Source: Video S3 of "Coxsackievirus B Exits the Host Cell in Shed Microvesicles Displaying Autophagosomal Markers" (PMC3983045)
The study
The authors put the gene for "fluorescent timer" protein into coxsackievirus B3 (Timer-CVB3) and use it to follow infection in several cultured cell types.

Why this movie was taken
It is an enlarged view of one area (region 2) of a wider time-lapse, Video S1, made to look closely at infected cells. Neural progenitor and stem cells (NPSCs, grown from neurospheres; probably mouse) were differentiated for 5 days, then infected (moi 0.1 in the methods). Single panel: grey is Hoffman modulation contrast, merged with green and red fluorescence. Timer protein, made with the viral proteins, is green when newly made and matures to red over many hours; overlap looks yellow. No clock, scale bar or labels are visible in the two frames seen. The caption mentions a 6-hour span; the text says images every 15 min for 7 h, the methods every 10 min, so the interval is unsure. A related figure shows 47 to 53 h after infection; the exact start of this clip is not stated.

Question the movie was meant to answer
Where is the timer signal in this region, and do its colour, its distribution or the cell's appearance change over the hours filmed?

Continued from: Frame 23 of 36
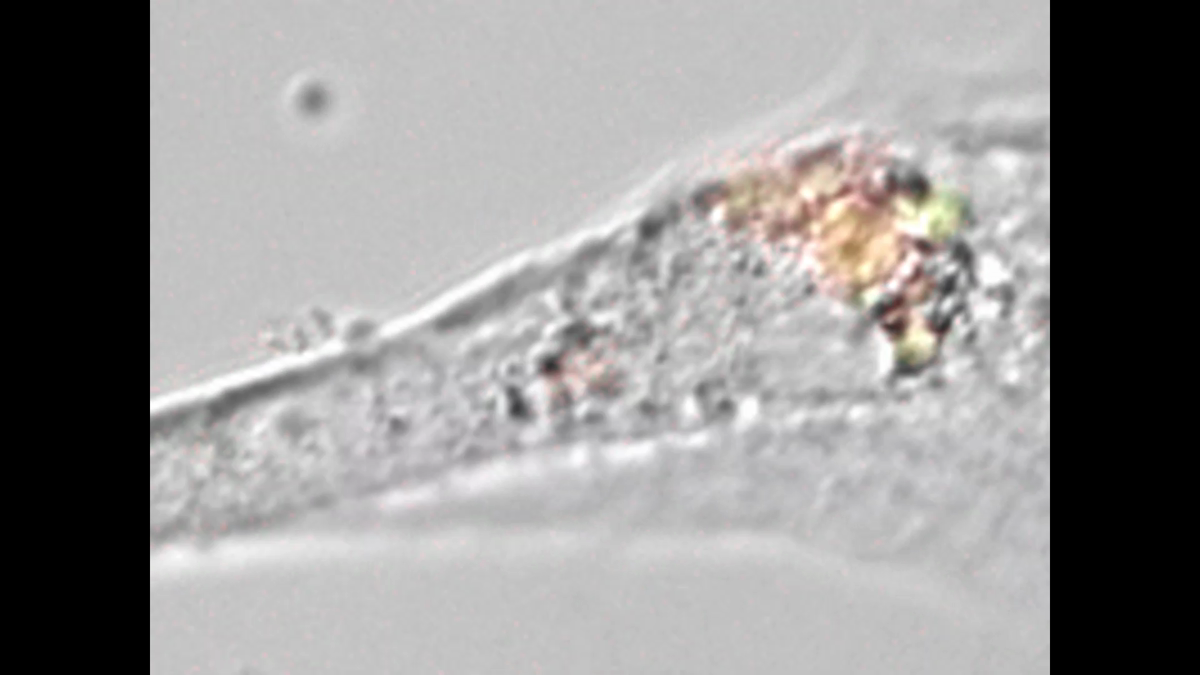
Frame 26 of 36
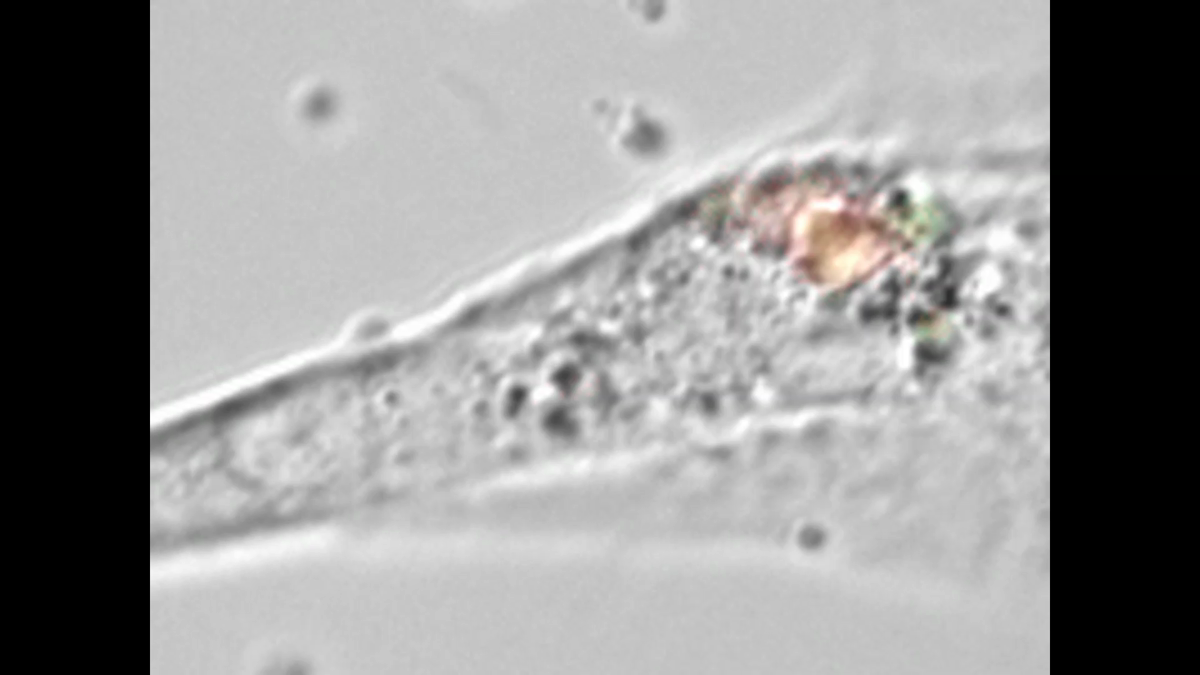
The cell keeps its most durable viral-protein store in the large mixed-age body over these roughly 30 to 45 minutes, while its other bodies dim. When matured signal drops almost everywhere at once midway, this body alone retains it strongly, so it probably holds the largest pool of old protein. The flanking and lower bodies then show mainly new timer, but part of the matured signal returns one interval later. Infected cells elsewhere in the same recording swing in step, so exposure or display drives this, not ageing.

The large body becomes angular, and its dark spot moves from the centre to the edge away from the flanking body, then blurs. An inclusion moving in soft contents fits, as does a passing granule. The flanking body's second lobe does not persist, making constriction unlikely.

The distant cluster loses nearly all timer as its dark granules sharpen; defocus or dispersal could explain this. The clump at the margin vanished within one interval, so it was debris. A pale, timer-free sphere appears once at the thick body's opposite edge, near the lower body, and is gone in the next frame; a brief bleb or passing debris would both look like this. The cell remains spread and unlysed.

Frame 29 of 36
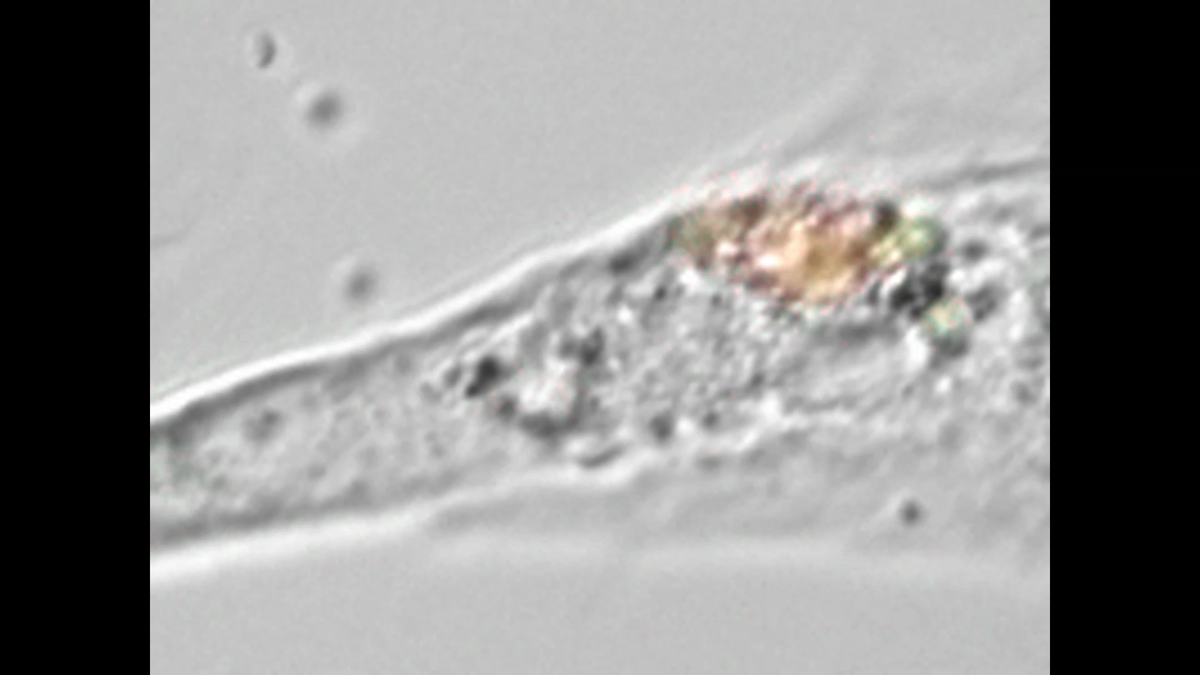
The cell body now shifts and reshapes, carrying its viral-protein stores with it, over roughly 30 to 45 minutes. The upper margin settles inward and flattens over the cluster, while the thick body's opposite edge advances over the thin, smooth lamella. The nucleus beside the cluster slides away from the tapering end, passing along the inner face of the main mass, while the tapering-end nucleus edges toward the tip. The nuclei now lie about five nuclear lengths apart, compared with about three early in the clip. Two cells sliding over each other, or one elongating binucleate cell, could do this; neither is rounding or lysis.

The large mixed-age body loses its angular outline and spreads lengthwise, so the upper bodies, this body and the flanking one read as a nearly continuous band. The flanking body is now mixed-age where it touches the large one but still mostly new on its far side. This could be the first mixing between them, though overlap in a flattened cluster is likelier.

In the distant cluster, the dark granules open into an arc around a clear area with faint matured timer, suggesting that its earlier dimming was not complete dispersal. Timerless debris passes by, with no release seen from this cell.

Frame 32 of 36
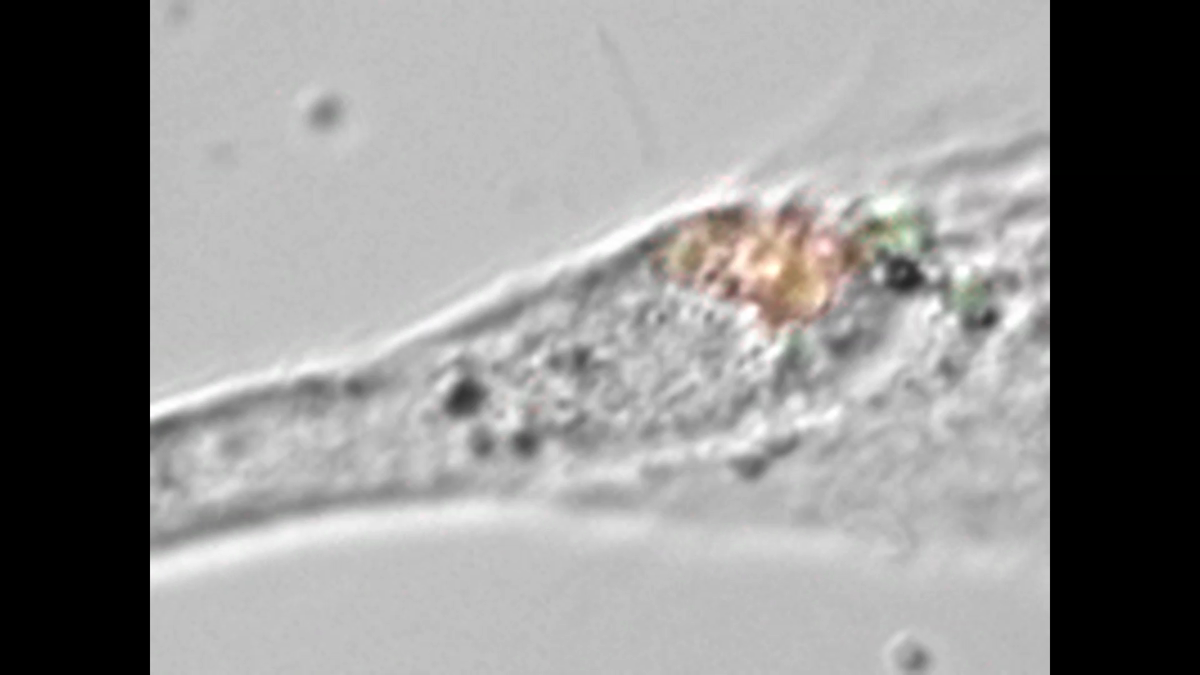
The cell now spreads its viral-protein stores apart rather than merging them, over roughly 30 to 45 minutes. The large mixed-age body moves toward the tapering end while the lower body moves steadily the other way, widening the distance between them by about a third. The nucleus keeps moving the same way as the lower body and now lies between it and the mass, while the other nucleus and the distant granules move tipward. Stores and nuclei are thus sorting into two groups that part along the cell axis. Cytoskeletal pulling inside one cell, or two overlapping cells sliding apart, could do this.

Matured signal first drops and then returns in much of the cluster, in step with cells elsewhere in the recording, so exposure or display is the likely cause. The lower body and the flanking body's far side stay mostly new, and my suggestion of a first mixing in the last note gains no support. Faint new-timer signal persists beneath the large body; small vesicles or out-of-focus material could give it.

In the distant cluster, the arc resolves into separate round granules with little timer. The neck beside it narrows slightly, but the cell remains spread and unlysed.

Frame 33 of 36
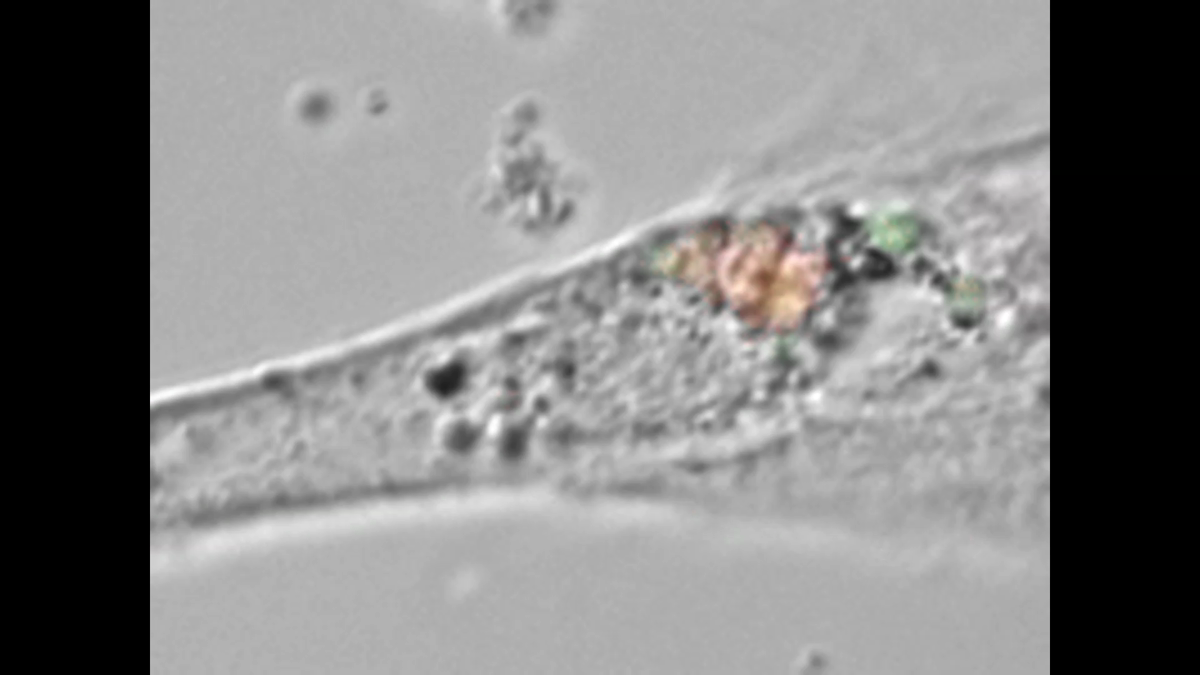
The cell now shows its mostly new-timer store as a distinct round body, clearly parted from the large mixed-age mass, after this interval of about 10 to 15 minutes. The mixed-age bridge between them is gone, and dark unlabelled granules, perhaps lipid droplets or lysosome-like bodies, fill the gap. The centres of the two bodies barely move apart in this interval, so sharper focus and less displayed matured signal uncover the gap more than motion opens it. The overlap suggested in my earlier note on the band is therefore much likelier than mixing.

The nucleus beside the cluster is now clearest as a smooth oval between the mass and the lower body. It lay on the other side of the mass earlier, so nucleus and mass have traded places along the cell axis.

The large mass shows a lobed outline with contents of uneven age, so it may be several packed compartments rather than the single soft body I have described. The lower body's new timer fills most of one rounded outline, with its dark end possibly relief shading or an attached granule.

Small new-timer signal persists beneath the mass. A large debris clump in the medium carries no visible timer, and the cell remains spread and unlysed.

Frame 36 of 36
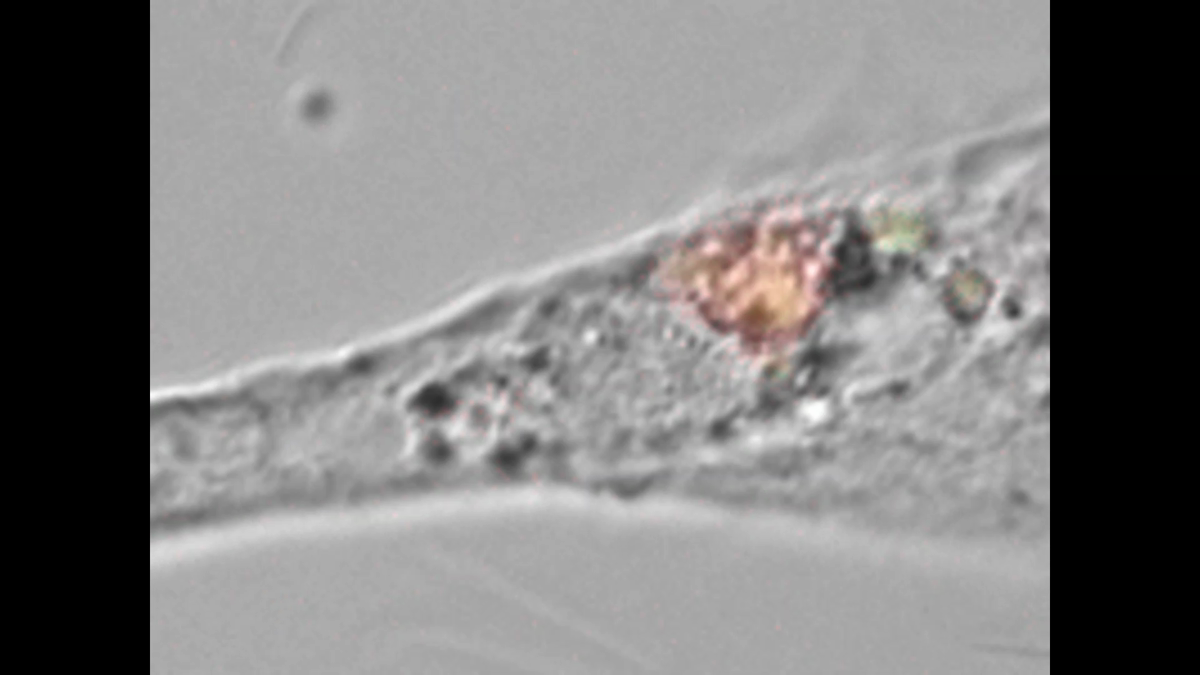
The cell ends the clip still holding its viral protein in separate bodies, none visibly released. Over these roughly 30 to 45 minutes the large mass first looks smaller, then broadens into a wedge, mostly in one interval, much as it looked shortly before. The flanking body, lower body and small spot beneath turn mixed-age in the last two intervals. Matured-channel speckle also rises outside the cell, and cells elsewhere in the recording redden at the same final step, so exposure or gain drives much of this rather than growth or maturation. The flanking body still keeps the most new timer, and dark granules still part it from the mass.

The thick body's edge first advances over the lamella, then loses definition; the lamella's free margin has drawn inward, and a small bump appears on it. The distant granules, now nearer the tip, regroup around a ring-like structure whose matured speckle barely exceeds background.

Across the clip, the two nuclei have moved from about three to about six nuclear lengths apart, and the cell, or two overlapping cells, repositions its stores without rounding or lysing. That fits slow or limited infection, autophagic storage or engulfed debris; timer alone cannot separate these or show that virus is still replicating.

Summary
Timer-CVB3 makes timer protein as its genome is translated, so new signal reports recent synthesis and matured signal older protein. At 10 minutes per frame, the clip lasts about 5.8 hours, matching the caption.

At 0 h, a spread cell, or two overlapping cells, held mostly new and mixed-age protein in rounded bodies beside a nucleus, with fine new puncta in the tapering end. Within about an hour the puncta faded, the ragged edges smoothed and the lower lamella spread. From about 1.7 to 4.2 h (frames 11 to 26), the largest body reversibly changed shape while its mostly-new neighbour stayed distinct. The two nuclei moved steadily apart, from about three to six nuclear lengths by the end. From about 4.2 h the upper margin settled over the stores; the main mass and distant granules moved tipward while the lower body and nearby nucleus moved the other way. At 5.8 h the mass was mainly matured, with two smaller bodies still partly new. Soft, separate compartments are likely. The cell stayed attached, without rounding, lysis or visible release.

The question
The movie answers this partly. It answers location well: bright timer stays in discrete bodies in one main cluster (frames 1, 11, 19, 29, 36). Distribution changes too: the tapering end loses most of its signal by frame 4, though faint new timer returns in later frames (16, 19, 28, 30). The distant cluster nearly loses its signal, and the bodies spread apart between frames 29 and 36.

The balance moves overall from new to matured timer, here and in other infected cells of the same recording, as ageing with little new supply predicts. In the largest body, new timer roughly halves while matured signal stays roughly level after the first frames. However, the swings between frames occur in step in cells across the field, so they come from exposure or display, not from these compartments. Bleaching is uncontrolled, so the rate of ageing is unclear. The cell remodels but shows no obvious viral damage. Ongoing replication and the compartments' identity remain unresolved.

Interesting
First, neighbouring bodies keep different protein ages for hours (frames 11, 19, 36), even though they share every exposure swing. They may fill separately without fusing, or be engulfed debris. In other cells CVB3 blocks autophagosome–lysosome fusion (PMC5833838), which could let autophagic bodies persist. I am fairly confident they stay distinct, but not of their origin. LC3 and LAMP1 markers, correlative electron microscopy, and feeding timer-positive debris to uninfected cells would test this.

Second, the fine new-timer puncta in the tapering end fade within the first hour, while large bodies persist. They could be small translation sites or vesicles that are degraded, transported or bleached. Because dim new timer reappears there later, above the level in the medium, part of the loss is only a fall below the displayed range. Confocal stacks at fixed exposure with a bleaching control, double-stranded RNA staining and lysosomal inhibition would help.

Third, the nuclei part along the cell axis, and the nearby nucleus passes the main mass to lie between it and the lower body (frames 19, 29, 33, 36). The separation is clear; whether one binucleate cell elongates or two cells slide apart is not. My confidence in the passing is moderate, because the outline fades around frames 25 to 29. A nuclear dye, a membrane label to separate overlapping cells, and nocodazole or dynein inhibition would test it.

